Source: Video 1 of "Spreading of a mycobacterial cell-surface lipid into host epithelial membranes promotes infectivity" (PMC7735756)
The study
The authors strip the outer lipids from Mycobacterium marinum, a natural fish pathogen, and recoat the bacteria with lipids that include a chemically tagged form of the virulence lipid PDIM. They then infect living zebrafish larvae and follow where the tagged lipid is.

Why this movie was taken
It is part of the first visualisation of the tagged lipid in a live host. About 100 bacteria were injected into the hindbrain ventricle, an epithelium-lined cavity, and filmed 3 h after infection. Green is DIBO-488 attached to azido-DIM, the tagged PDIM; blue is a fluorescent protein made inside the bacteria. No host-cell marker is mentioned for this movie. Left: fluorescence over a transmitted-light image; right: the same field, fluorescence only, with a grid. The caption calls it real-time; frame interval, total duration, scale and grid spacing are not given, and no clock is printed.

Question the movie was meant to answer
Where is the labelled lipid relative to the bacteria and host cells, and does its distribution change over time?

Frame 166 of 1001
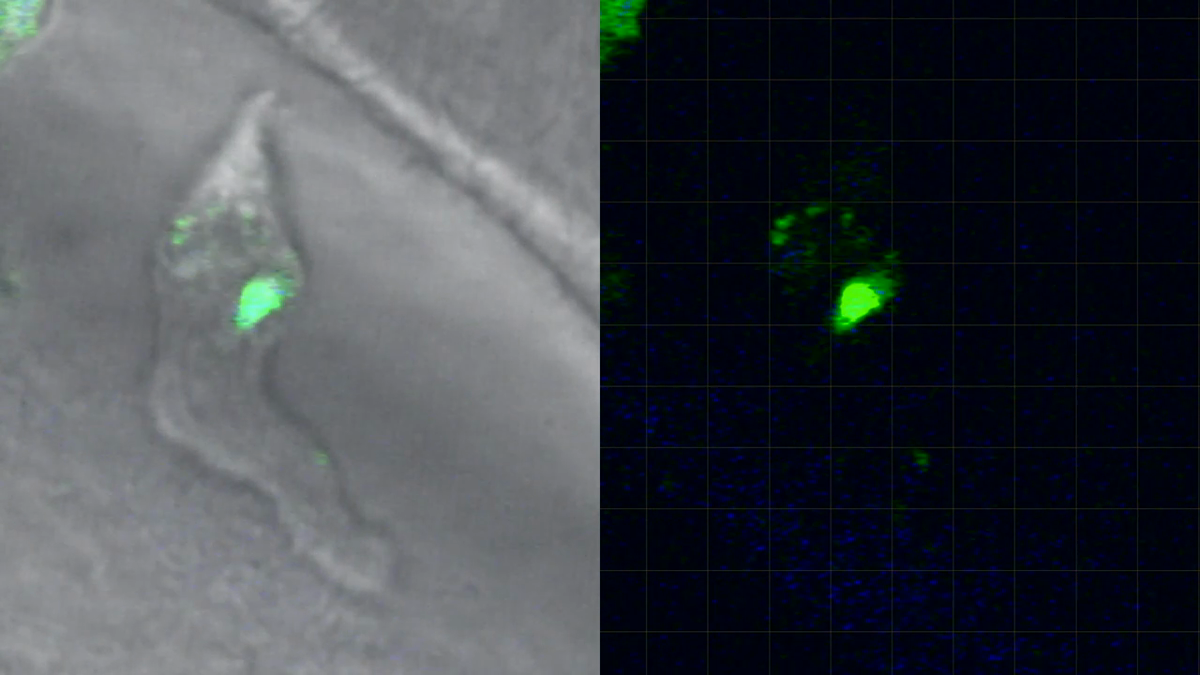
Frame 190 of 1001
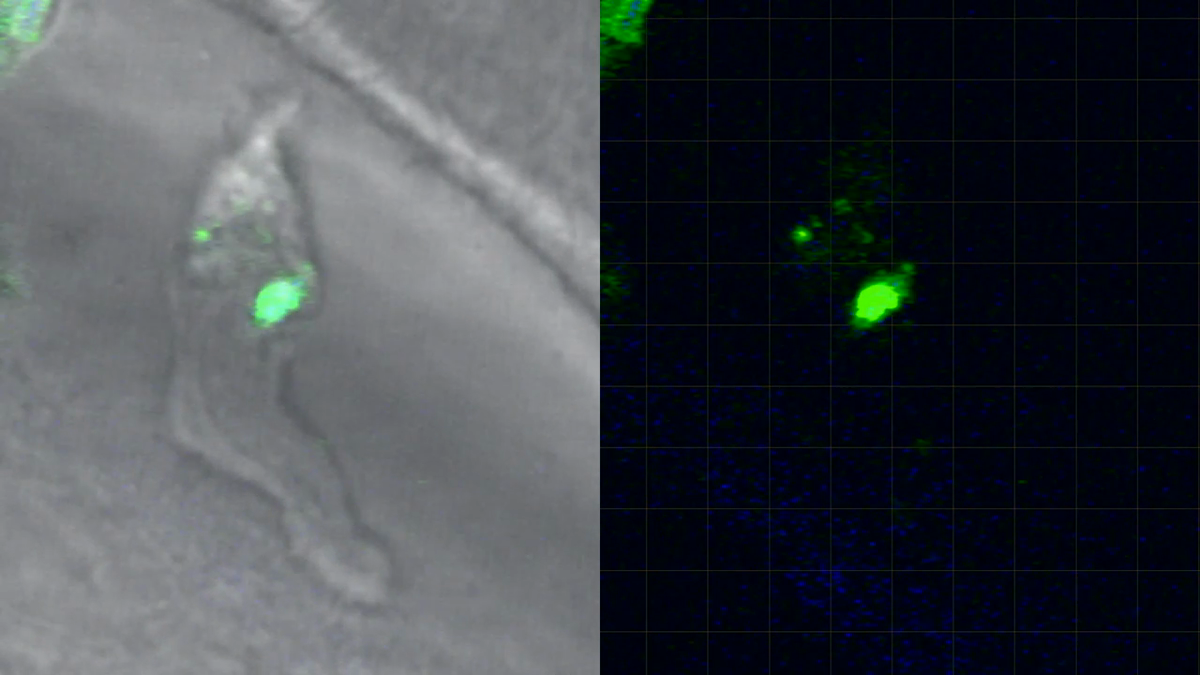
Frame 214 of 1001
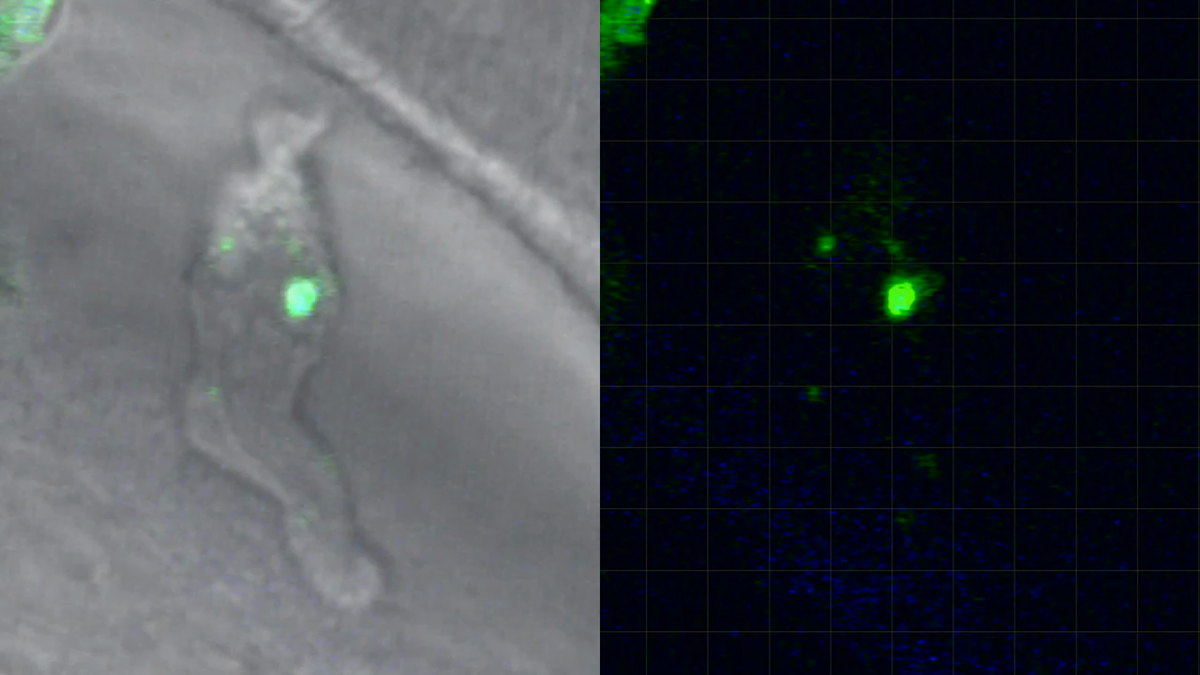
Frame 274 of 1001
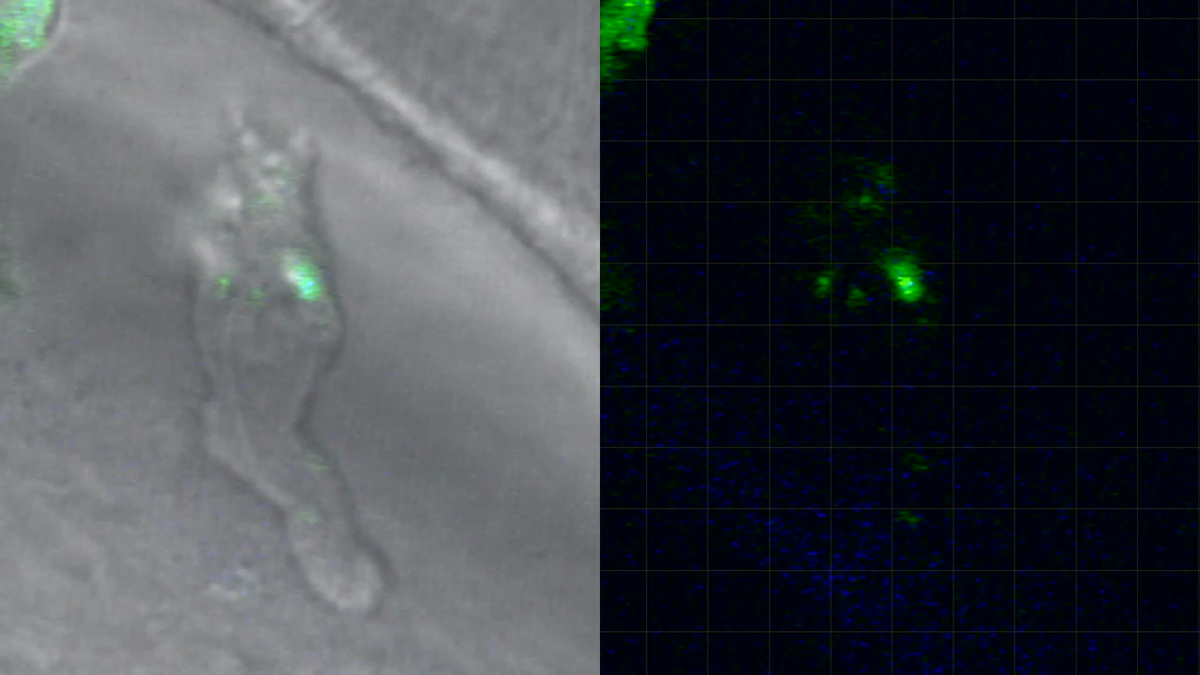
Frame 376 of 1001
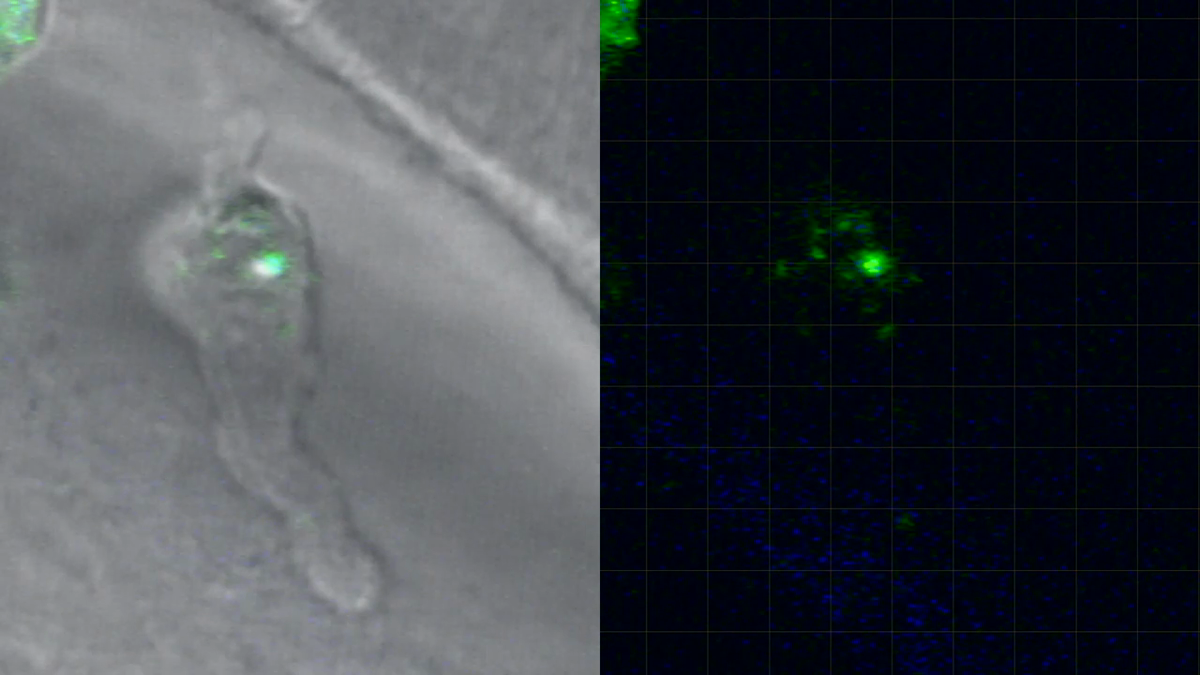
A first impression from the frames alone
Two azido-DIM spots without clear bacterial signal approach, pass and separate in opposite directions. Seen: one spot leaves the arm-side margin and travels inward past the level of the bacterium, while the marginal spot of the vesicle-rich end moves toward the arm. The nearby outline moves less than they do. Inference: a single cytoplasmic flow or a focus change would not easily move neighbours in opposite directions. Separate endosomes on microtubules, or lipid patches on opposite cell faces carried by different cortical flows, would fit. The tagged lipid would then be in a mobile host pool rather than fixed debris. Spot identity is least certain where they come close.

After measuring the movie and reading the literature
Two lipid spots pass inside one phagocyte's outline
In one infected fish phagocyte, two spots of a tagged bacterial lipid with no detectable bacterial signal pass each other once: one crosses nearly stationary cell texture, while the other moves largely with the cell texture beside it.

This rests on one pass, one pair of spots and one cell; the movie has no replicate, depth, scale, clock or host-membrane marker, so what carries the lipid cannot be tested here.

The phagocyte holds bacteria coated with green-tagged PDIM and several smaller green spots. Spot A leaves the margin near the arm and travels towards the vesicle-rich end; spot B, at the edge of that end, moves slowly towards the arm. They close from 168 to 31 pixels, pass side by side near frame 280 and draw apart. The 372 distinct pictures are probably all the movie contains. In 11 of 11 pictures around the pass a dark valley separates the spots, so they neither merged nor swapped. After about frame 295 B blurs and A enters a crowd, so the first reader's end point of 343 is too late. Neither spot has detectable blue where the same measure detects bacteria, although colour compression limits sensitivity.

The pixels add an asymmetry. With the spots masked out, cell texture beside A stays nearly still while A moves about 17 pixels per four pictures; an imposed shift of similar size was recovered. This is secure for frames 249-291 and weak before. Texture beside B moves largely with B, (12,-6) against (15,-2) pixels per eight pictures. The fit is not perfect: later B descends nearly twice as fast as its texture, and optical flow differed sideways. Patches 40 pixels from B moved differently, so only the nearby border, not the whole granular end, carries it. B's motion is therefore mostly local shape change, perhaps with some of its own; A needs another cause.

That cause is inferred. An endosome and a patch at the cell surface on a moving cortex both fit, because transmitted light would miss a thin cortex at another depth. A single turning surface would need to carry A about six times as far as the bacterium, which is unlikely but not fully excluded in three dimensions. Opposed neighbours are uncommon elsewhere: 8 of 113 windows, three near this pass.

The paper already says of this movie that the lipid moves relative to host cells, and shows distal puncta in macrophages in Figure 3A. None of the figures opened shows trajectories. Transfer of PDIM to macrophage membranes and two-way endosome traffic are known. What remains new is one measured pass and its asymmetry. Fast z-stacks with endosome and plasma-membrane markers would decide whether A is inside or on the cell.

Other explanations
1. Two endosomes on microtubules in opposite directions (about 18%). For: opposed neighbours; B partly outruns its texture late. Against: most of B's motion is shared by local texture. Untested: no inhibitor or marker.
2. Lipid patches on opposite cell faces on different cortical flows (about 17%). For: steady A, brightness changes suggesting depth, lipid known in macrophage membrane, and transmitted light could miss a thin cortex. Against: no direct evidence of depth or cortex.
3. Rotation or deformation of one surface, or focus change (about 7%). For: the bacterial outline turns from 59 to 126 degrees in 207-293 and B defocuses. Against: A travels 144 px net while the bacterium moves about 23; a rigid in-plane turn cannot change spacing from 168 to 31 px. A tilted 3-D turn is not fully excluded.
4. Identity swap (under 3%): excluded at closest approach; possible after about 299.
5. Faint or out-of-focus bacteria (a few per cent, could coexist with any transport): no blue found, though encoding limits sensitivity.
6. Drift, repeated frames or compression as cause: excluded.

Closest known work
Nearest: PMC7735756 (opened, source): same lipid, host and movie, and already says the lipid moves relative to host cells. What is left as new: one quantified pass of two off-bacterium spots, with different relations to local host texture.
PMC7456886 (opened, passages): DIM transfer from mycobacteria to macrophage membranes and spread beyond the contact in a supported bilayer. Differs: cultured cells and model membranes; no punctum trajectories in the passages read.
PMC3167862 (opened, passages): Rab5 endosomes at 28 frames/s, long inward dynein-driven bursts, and two-way transport discussed. Same: directed puncta. Differs: no bacterial lipid; cultured cell lines.
PMC2632888 (abstract only): DIM alters macrophage plasma-membrane organisation.
PMC2671458 (abstract only): membrane domains accumulate in the neutrophil uropod; a surface analogue only.
No searched title or abstract described tracking of individual PDIM puncta in a live host phagocyte; full texts and closed papers were not covered.

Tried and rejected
Identity swap: rejected at the pass (11 of 11 pictures). Drift: at most 1.3 px. Repeated frames: removed before tracking. Rigid in-plane rotation: rejected by spacing.
General transport towards the granular end: suggested by 11 of 11 long automatic tracks but not upheld; in 45 20-picture windows 24 went up and 18 down, with linking errors.
Spot matching itself in the red channel: tested by masking the spot; B's shared motion survives.
The whole cap carrying B: rejected, patches 40 px away moved differently.
Results against or noisy: a check's automatic texture match for A gave outlying (24,34) at match 0.52 in 207-261 and (4,-2) at 0.64 in 261-315; A's early-half interval is wide; B's optical flow disagreed sideways. An unmasked 4-picture match for B barely beat zero movement (0.89 versus 0.84); the 8-picture test is the discriminating one. No um/s is given because scale and interval are unknown.

